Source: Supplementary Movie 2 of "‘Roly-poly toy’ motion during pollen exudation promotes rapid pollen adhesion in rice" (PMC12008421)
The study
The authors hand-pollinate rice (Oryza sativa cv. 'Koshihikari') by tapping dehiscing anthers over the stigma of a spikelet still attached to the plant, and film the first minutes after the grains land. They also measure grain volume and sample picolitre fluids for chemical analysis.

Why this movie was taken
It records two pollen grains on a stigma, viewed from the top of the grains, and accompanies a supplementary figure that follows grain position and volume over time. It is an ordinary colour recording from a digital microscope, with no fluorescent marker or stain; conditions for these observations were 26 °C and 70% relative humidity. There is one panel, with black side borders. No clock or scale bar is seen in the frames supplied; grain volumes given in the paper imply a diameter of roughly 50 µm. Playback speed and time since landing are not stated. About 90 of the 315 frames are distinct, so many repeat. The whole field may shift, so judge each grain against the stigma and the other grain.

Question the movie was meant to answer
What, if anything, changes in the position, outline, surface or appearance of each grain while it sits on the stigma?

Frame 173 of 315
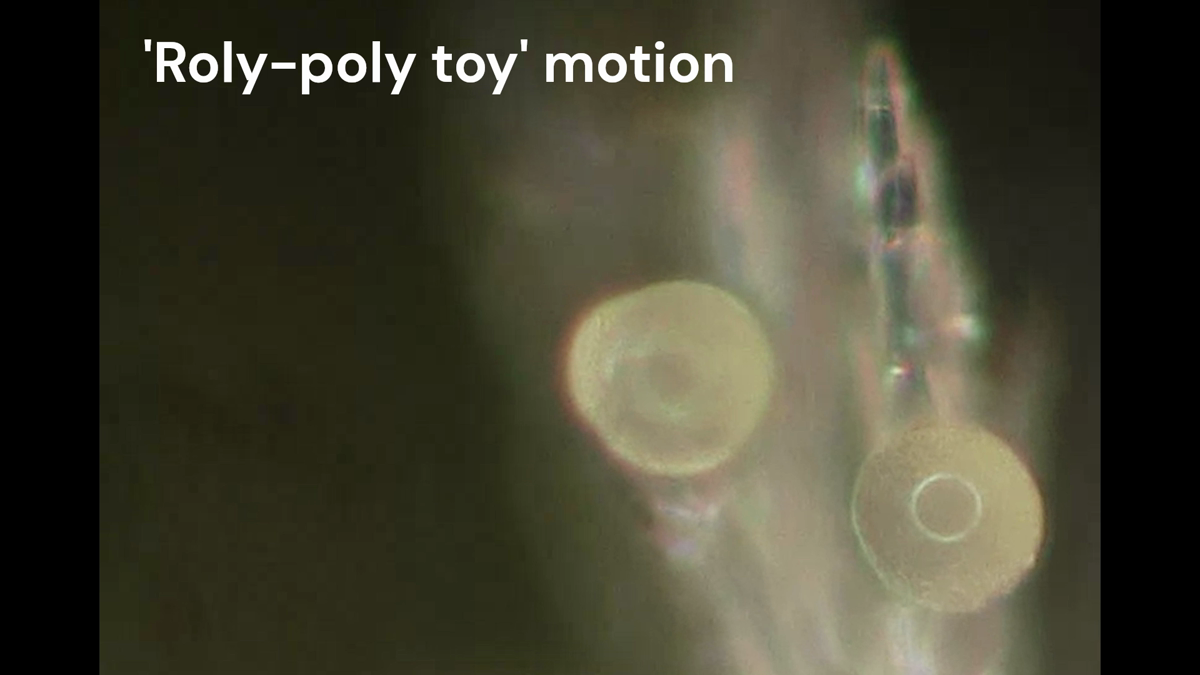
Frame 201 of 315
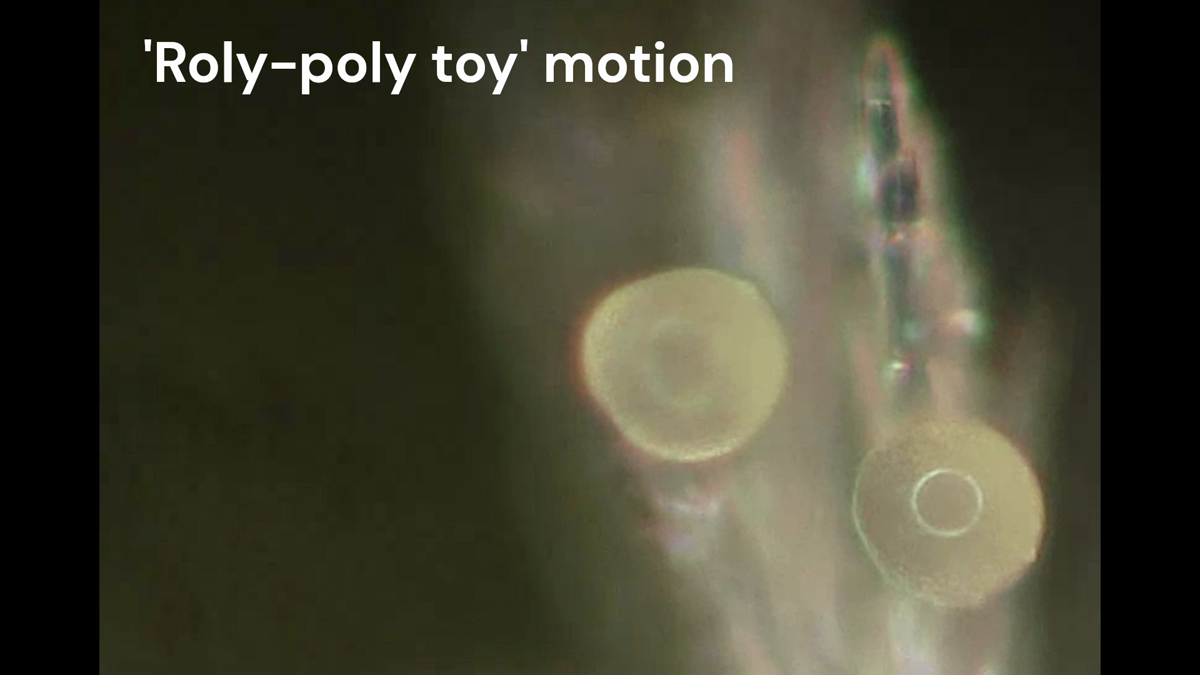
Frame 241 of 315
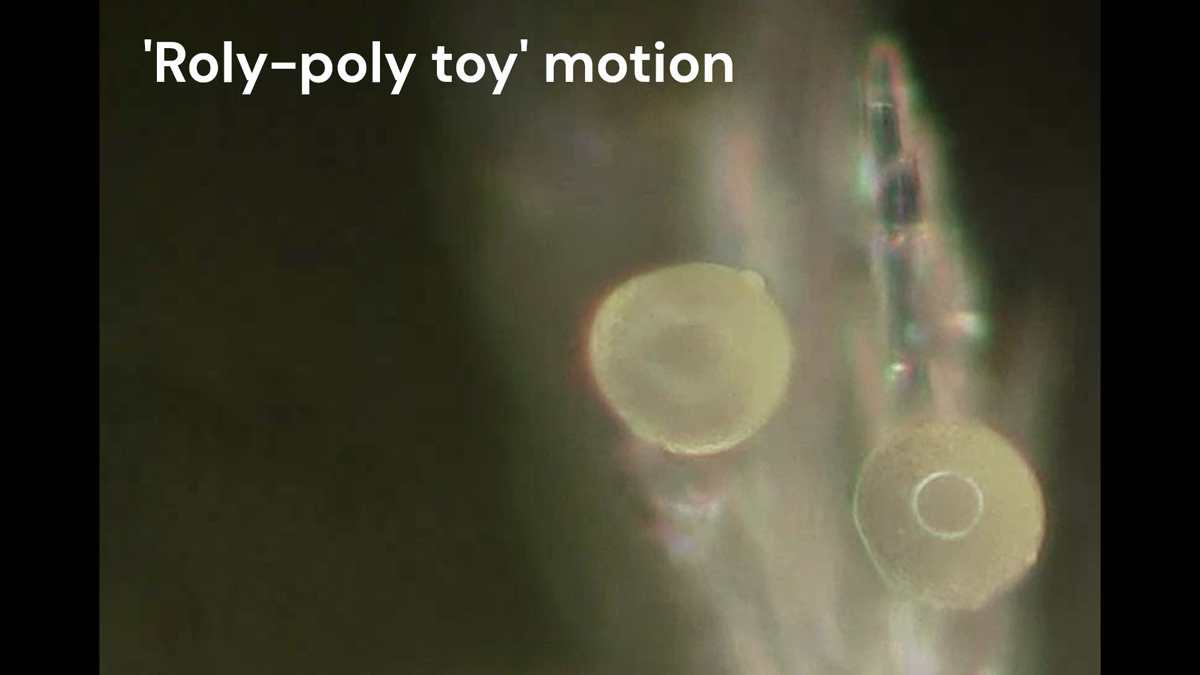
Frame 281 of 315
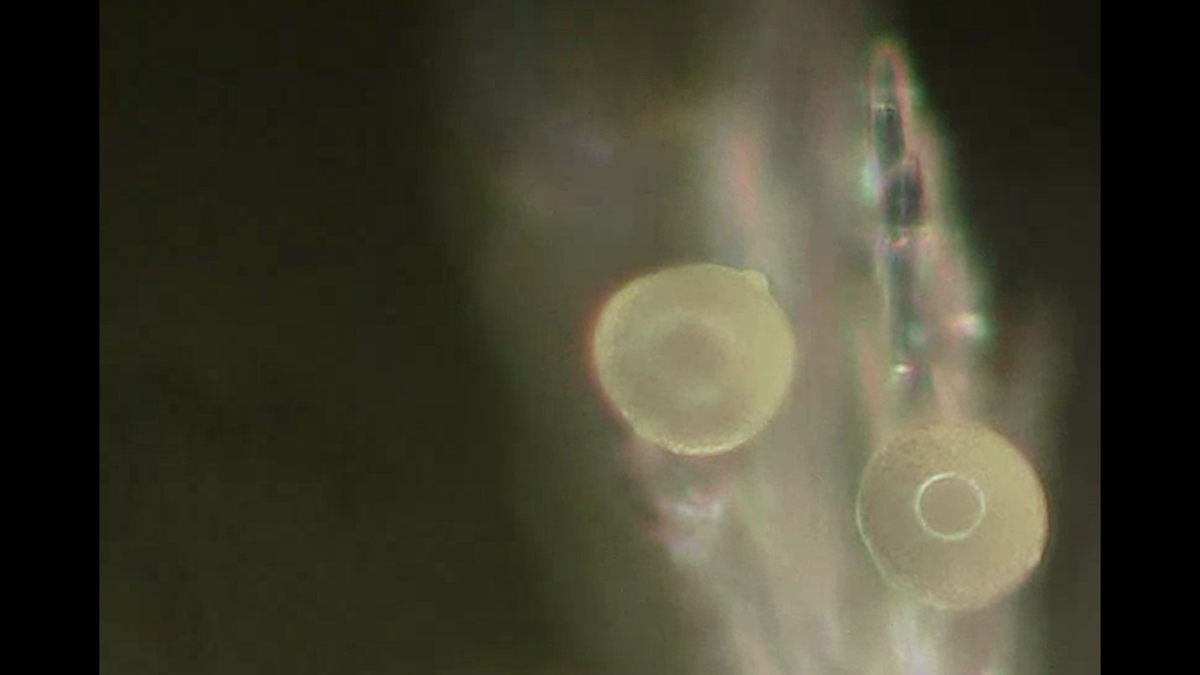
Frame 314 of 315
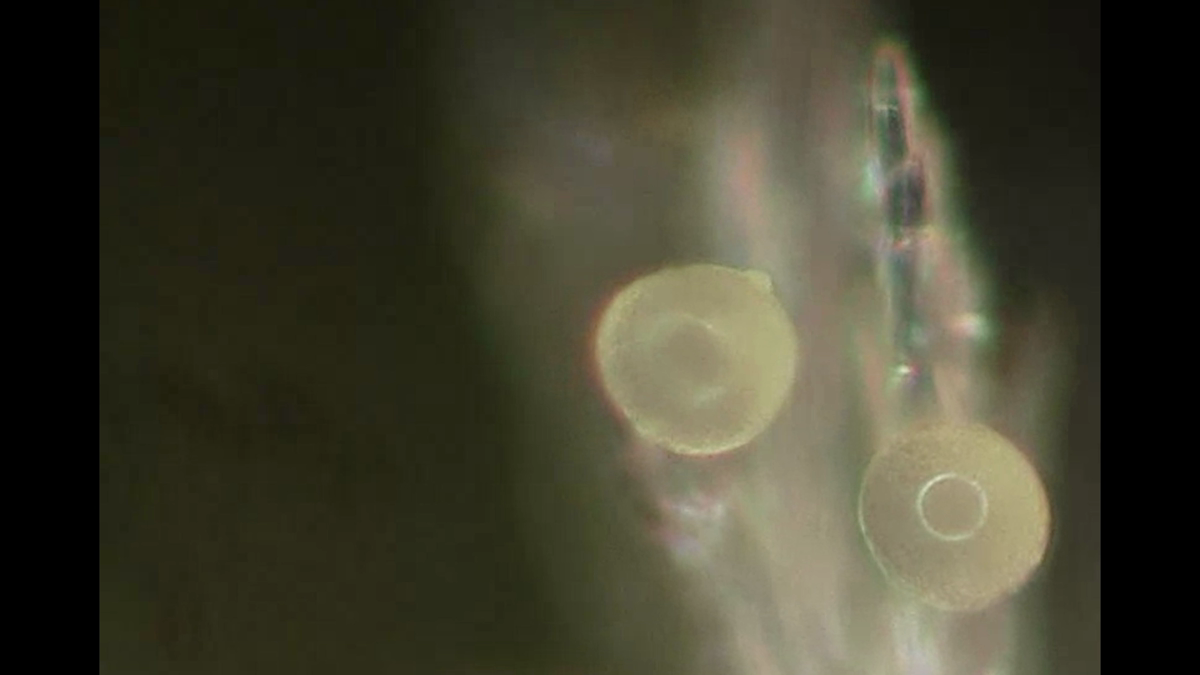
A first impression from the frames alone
A blunt knob appears on the edge after the swing and then persists. Seen: a slight corner at about frame 201 becomes a notched knob by about 224 to 241 and stays at one place on the outline to 314 without lengthening. It looks about as opaque as the wall, not clearly glassy. Known: grass pollen has one pore with a raised rim and a lid, and the authors label similar knobs in the companion movie as exudation. Inference: it is an early bead of fluid, or the pore rim or lifted lid; fluid leaving through the pore would combine them. If it is exudation, it is a visible loss of fluid within seconds of capture.

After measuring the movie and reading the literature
A swelling bump appears on rocking rice pollen
On one of two rice pollen grains filmed as they rocked on a stigma, a small bump first showed as a pale patch near the edge, then broke the outline and kept rising, much like the beads that the authors label elsewhere as fluid leaving the grain.

Rice pollen sheds fluid within about 20 s of reaching the stigma, then rocks and sticks. The first reader saw a blunt knob on one rocking grain and took it for fluid or the germ pore.

What is untested comes first. Nobody sampled this knob, the pore was not located, and the movie ends before any clear droplet forms. The knob is on 1 of the 2 grains.

The knob is real. Measured against a circle fitted to the grain's right side without the knob, the outline departs by 1-2 px before the swing, 7.1 px at frame 201 and 12.8 px at 313. Two parts of the description change. The knob does lengthen (r = 0.94 from 217 to 313), and a bright patch lies just inside the rim at the same angle from about frame 100.

Could a fixed bump have tilted into view? For the sudden step at 201, yes: the swing moved the grain 21 px, up to 12.7 deg of rolling. For later growth, no, unless the grain spins without rolling: a rigid bump would need about 18 deg more after 217, and the grain's movement gives 2.2 deg, with surface texture nearly still.

The neighbouring grain is a weaker control than I wanted. It shows no new knob by eye, but its fitted outline changes by 5-8 px at the arc ends, against 11.3 px for the knob.

In Movie 1, both grains develop a dome. The measured one goes from opaque corner to knob to clear dome at one angle, and the authors star it as exudation. The other, seen face-on, goes from pale patch to dome (by eye). Movie 3 cannot be scored. So 3 of 4 grains followed carry such a dome. I favour an early exudation bead at about 80%, with fluid inferred.

As a cap it would hold about 0.1 pL, while Fig. S3 has this grain losing about 5.4 pL, so it is a minor part of the loss.

The paper reports this kind of event in its text, Figs 1, 2 and S1 and Movie 1, including 'subsequent small exudation' during rocking. It does not mention this knob. The finding is mainly an unlabelled instance of what the paper reports.

One question stays open. A single, fixed, lasting dome is what a germ pore would give, and the authors could not say where the pore ends up. Smaller beads on Movie 1's grain and several per grain in oil count against it. Staining the pore after filming would decide.

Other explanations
Germ pore (raised rim, lid or swelling inner wall, with or without fluid), about 30%, overlapping with the best explanation. For: one dominant fixed dome on each of 3 grains with a knob; rice has one pore with annulus and plug. Against: smaller starred beads elsewhere on the same Movie 1 grain, several beads per grain in oil, no pore located in any of the 4 grains.
Fixed bump tilted into profile, about 13% as the whole story. For: appears during a swing of up to 12.7 deg of rolling, and a patch lies just inside the rim before it. Against: about 18 deg more is needed after 217 and only 2.2 deg is available if it does not slip; the patch brightened from nothing at frames 97-110. Spin with slip is not excluded at the swing.
Debris, about 5%. For: opaque. Against: precursor, fixed angle, steady growth.
Focus or compression artefact, about 2%. The outline fit is imperfect (grain #2), but the knob has a notch and shape visible in many distinct frames.
Pollen tube: unlikely, since germination in the paper is at about 120 s in oil.

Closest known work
Nearest: PMC12008421 (opened; the source paper). Same cultivar, same set-up, same kind of bead, labelled in Movie 1, Fig. 2 and Fig. S1. Left as new: only that grain #1 of Movie 2 carries an unlabelled one, with a precursor patch and measured growth.
It cites older work on grass pollen 'sweating' from pore and non-pore wall (not opened; known here only through this paper).
PMC11130342 (opened, keyword passages): rice pore with raised annulus and plug; development, no filming on stigma.
PMC5138494 (opened, keyword passages): grass pores e.g. 3-5 um, annulus 9-14 um; other species, fixed pollen.
PMC7465243 (opened, keyword passages): review including rice pollen hydration; the search returned no passage on exudate beads.

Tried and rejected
Colour-channel outline: too noisy; replaced by luminance edge and arc fit. Texture tracking across the swing: decorrelated, so no measured rotation angle. Grain #2 rim control: first fit failed; rerun on the right side only fits the rim but leaves 5-8 px changes at the arc ends, so it is not a clean negative. Movie 3 as a repeat: obscured and too late. First crop missed the knob.

